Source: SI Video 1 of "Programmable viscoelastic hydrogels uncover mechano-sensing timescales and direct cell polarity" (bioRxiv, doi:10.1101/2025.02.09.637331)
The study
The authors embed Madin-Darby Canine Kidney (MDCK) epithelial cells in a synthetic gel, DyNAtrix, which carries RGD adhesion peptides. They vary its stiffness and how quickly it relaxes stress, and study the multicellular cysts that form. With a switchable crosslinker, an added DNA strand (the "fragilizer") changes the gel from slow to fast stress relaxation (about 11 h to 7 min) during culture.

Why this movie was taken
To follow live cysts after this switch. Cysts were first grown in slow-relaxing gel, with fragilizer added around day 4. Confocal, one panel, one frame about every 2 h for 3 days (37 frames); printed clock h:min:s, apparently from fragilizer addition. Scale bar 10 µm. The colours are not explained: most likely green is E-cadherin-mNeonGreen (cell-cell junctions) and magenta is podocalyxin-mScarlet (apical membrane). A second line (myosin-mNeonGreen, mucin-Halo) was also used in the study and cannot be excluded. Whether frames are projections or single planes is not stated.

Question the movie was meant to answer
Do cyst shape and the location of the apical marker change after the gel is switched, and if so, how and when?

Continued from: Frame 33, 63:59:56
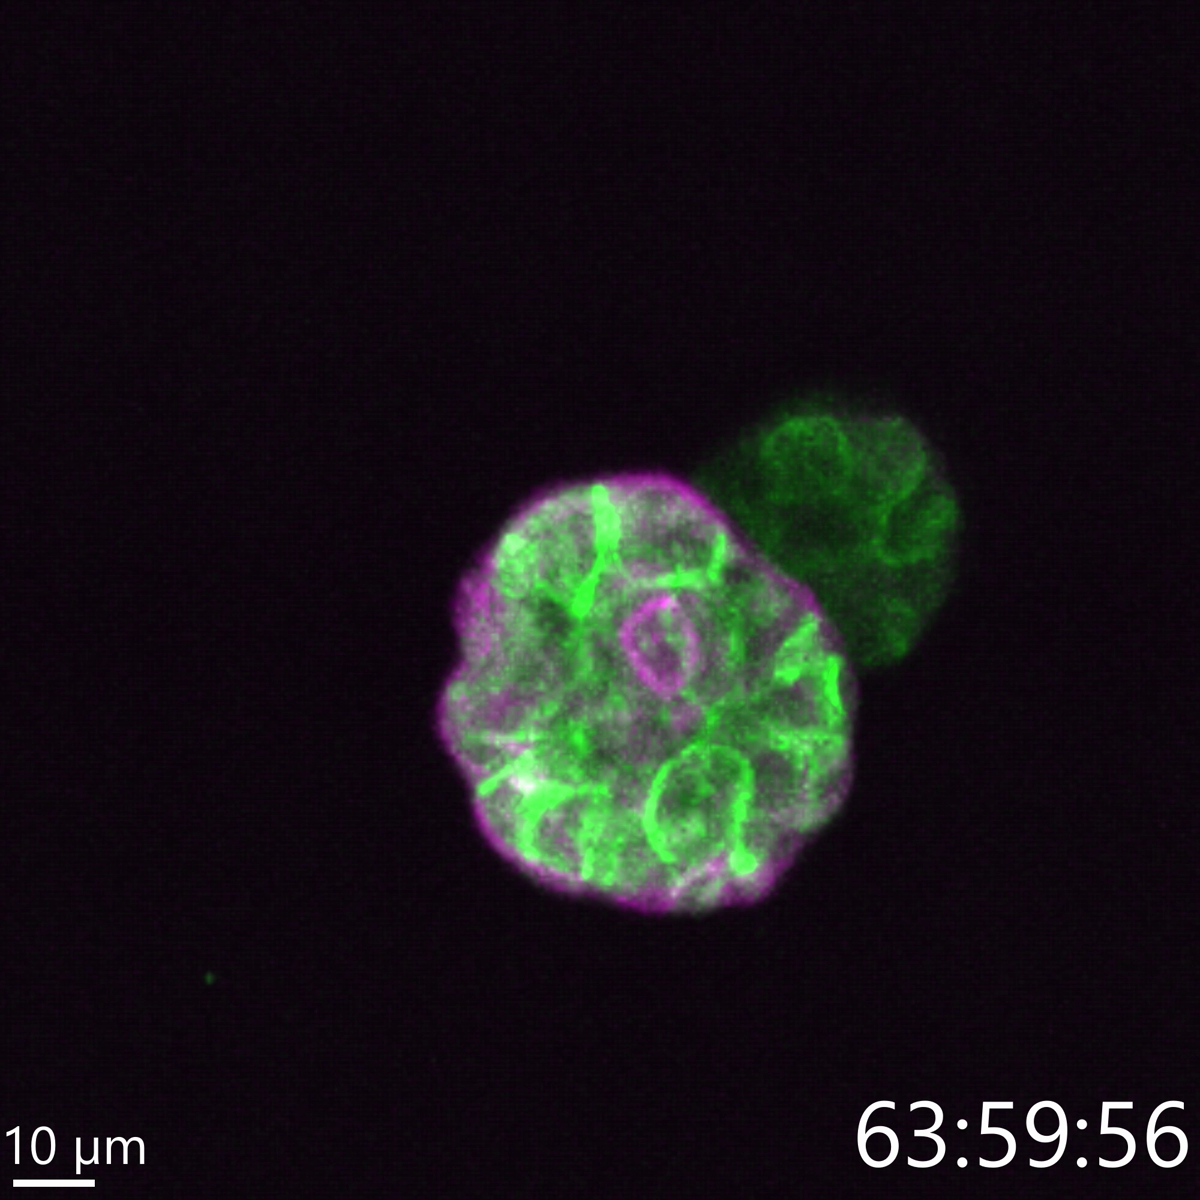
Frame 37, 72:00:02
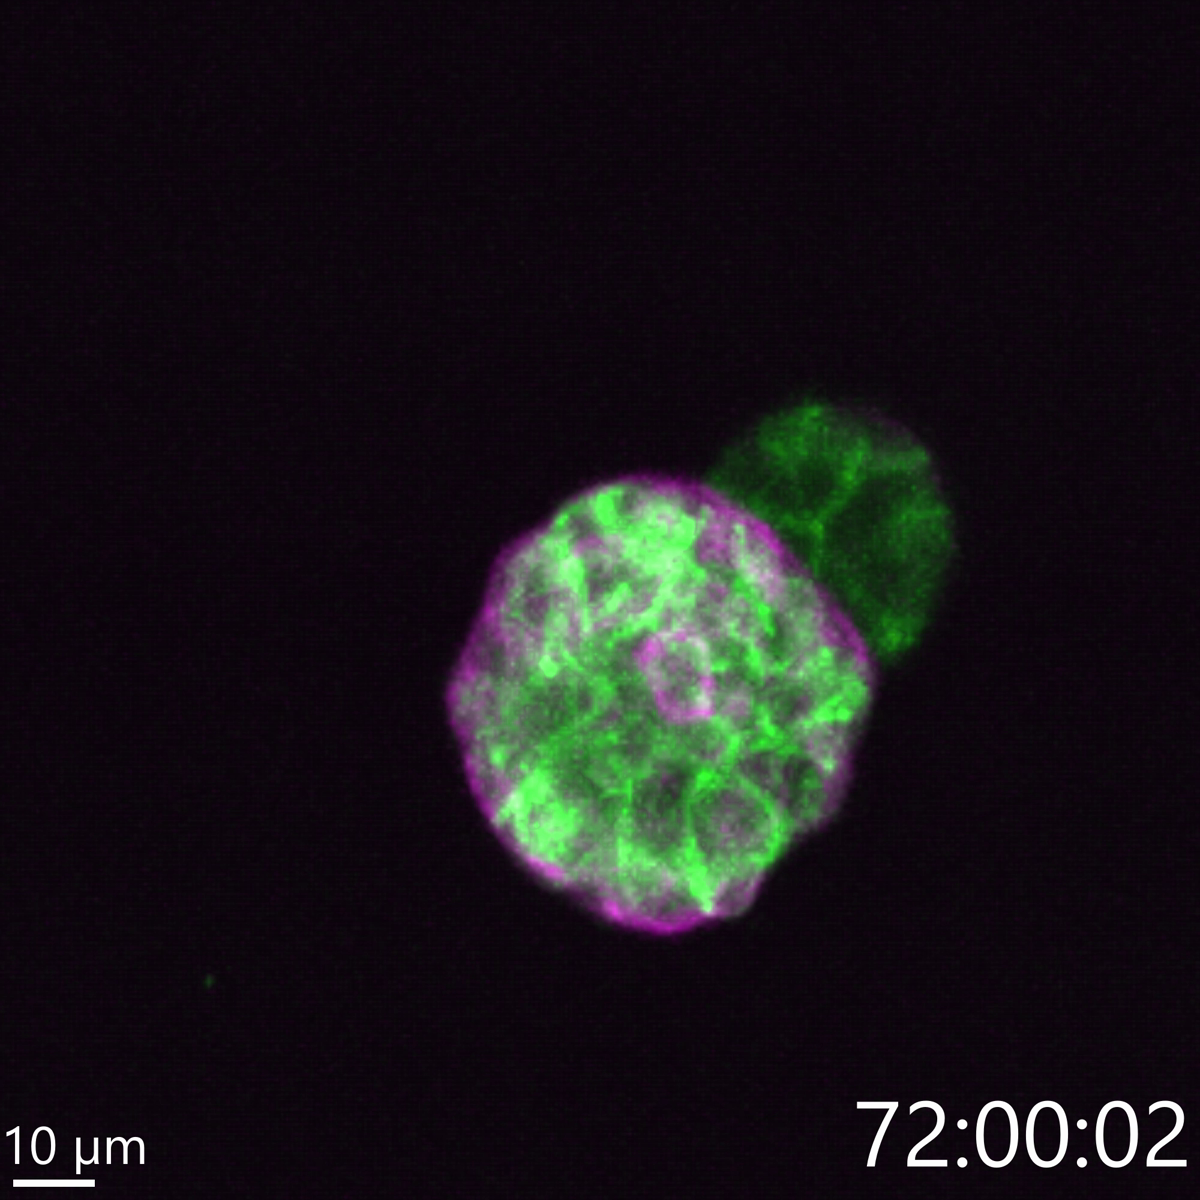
The larger cyst ends the movie still apical-out, 26 h after the flip, so the inverted state is stable on this timescale. Podocalyxin lines nearly all the gel-facing surface, while the sharp junction spokes of 64-66 h give way by 72 h to a finer mesh through the cyst, perhaps as cells repack or are cut more obliquely.

The surface stays mobile: a podocalyxin-rich bulge about 8 µm wide and 5 µm high appears at 66 h and is gone by 68 h, when a broad lobe protrudes elsewhere; by 70 h the cyst is rounder. Brief cortical blebbing and cell bulging could explain this. The cyst is barely larger.

The internal podocalyxin ring brightens again at 66-68 h, dips at 70 h and is still present at 72 h, so the earlier dimming was a fluctuation rather than the progressive retrieval I suggested; this small compartment probably remains a residual lumen or vacuole.

The neighbour's junctions sharpen around large polygonal cells, without a bright lumen. Faint podocalyxin strengthens slightly in a cap on its outer side at 66-68 h, still far weaker than the larger cyst's coat. The roughly 44 h delay suggests slow cellular repolarisation after gel softening, but without an unswitched control this movie cannot prove cause.

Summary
MDCK cells build a cyst by placing podocalyxin on an apical surface, usually around an inner lumen, with junctions joining neighbours and integrins gripping the matrix. At the switch (0 h) the larger cyst, about 42 µm across, was apical-in with several internal pockets. For 44 h it kept this polarity while its lumens branched, joined and shifted around interior cells; it met its neighbour by 6-8 h and grew to about 48 µm by 26 h. At 36-40 h an apical band lay just beneath the rim, then moved deeper by 44 h as the cyst briefly looked smaller. Between 44 and 46 h podocalyxin appeared over most of the gel-facing surface and internal pockets shrank by about 70% in bright area. One pocket was joined to the surface by a thin line at 46 h and a wedge at 48 h, then vanished. The coat was nearly complete by 50 h and persisted to 72 h, while the outline became lobed from about 60 h. The smaller neighbour showed no bright lumen, only faint apical marker at its edge that more than halved by 40 h and recovered slightly later. The yielding gel probably weakened the cells' basal cue, but the movie does not show signalling.

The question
Partly answered. Apical location clearly changes in the larger cyst: internal at 0, 26 and 40 h, largely peripheral at 46 h, still peripheral at 72 h. The flip becomes visible within one 2 h interval, about 44 h after the switch, so it is far slower than the gel's 7 min relaxation. The paper's second movie shows another switched cyst flipping between 26 and 28 h, so abruptness recurs but timing varies. The authors likewise report about a day of gradual lumen deformation, no progressive basal podocalyxin and a switch in under 2 h. Shape changes less: the cyst enlarges, transiently looks compact and later becomes lobed, but stays compact, without lasting elongation or branching. The neighbour shows no comparable switch. How podocalyxin moves is unresolved. With two inverting cysts, no unswitched control and unknown optical sectioning, these movies cannot establish that the gel switch caused inversion.

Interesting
1. Inversion is late but nearly cyst-wide within 2 h. The pocket joined to the surface at 46-48 h favours lumens opening and the tissue everting, as in other MDCK cysts (PMC13405224), over purely vesicular delivery. I am confident of the abruptness, moderately of the opening. Imaging full volumes every few minutes, with pulse-labelled surface podocalyxin and a lumen dye, would separate trafficking from opening; integrin or ROCK perturbation would test the trigger.

2. An apical ring, about 10 µm across, persists inside from 52-54 h to 72 h despite the outer coat. It may be a sealed lumen whose cells retain an inner apical face, or a vacuole. Its persistence is fairly certain, its identity not. Tight-junction and membrane markers, or electron microscopy, would distinguish these.

3. The neighbour carries faint apical marker at its edge and in small internal spots at 0 h, and the edge signal fades, so it may have been partly apical-out before the switch, or express the reporter weakly. Confidence is low. Staining endogenous podocalyxin and laminin in many cysts, before and after switching and with controls, would test whether slow gel already permits mixed polarity.

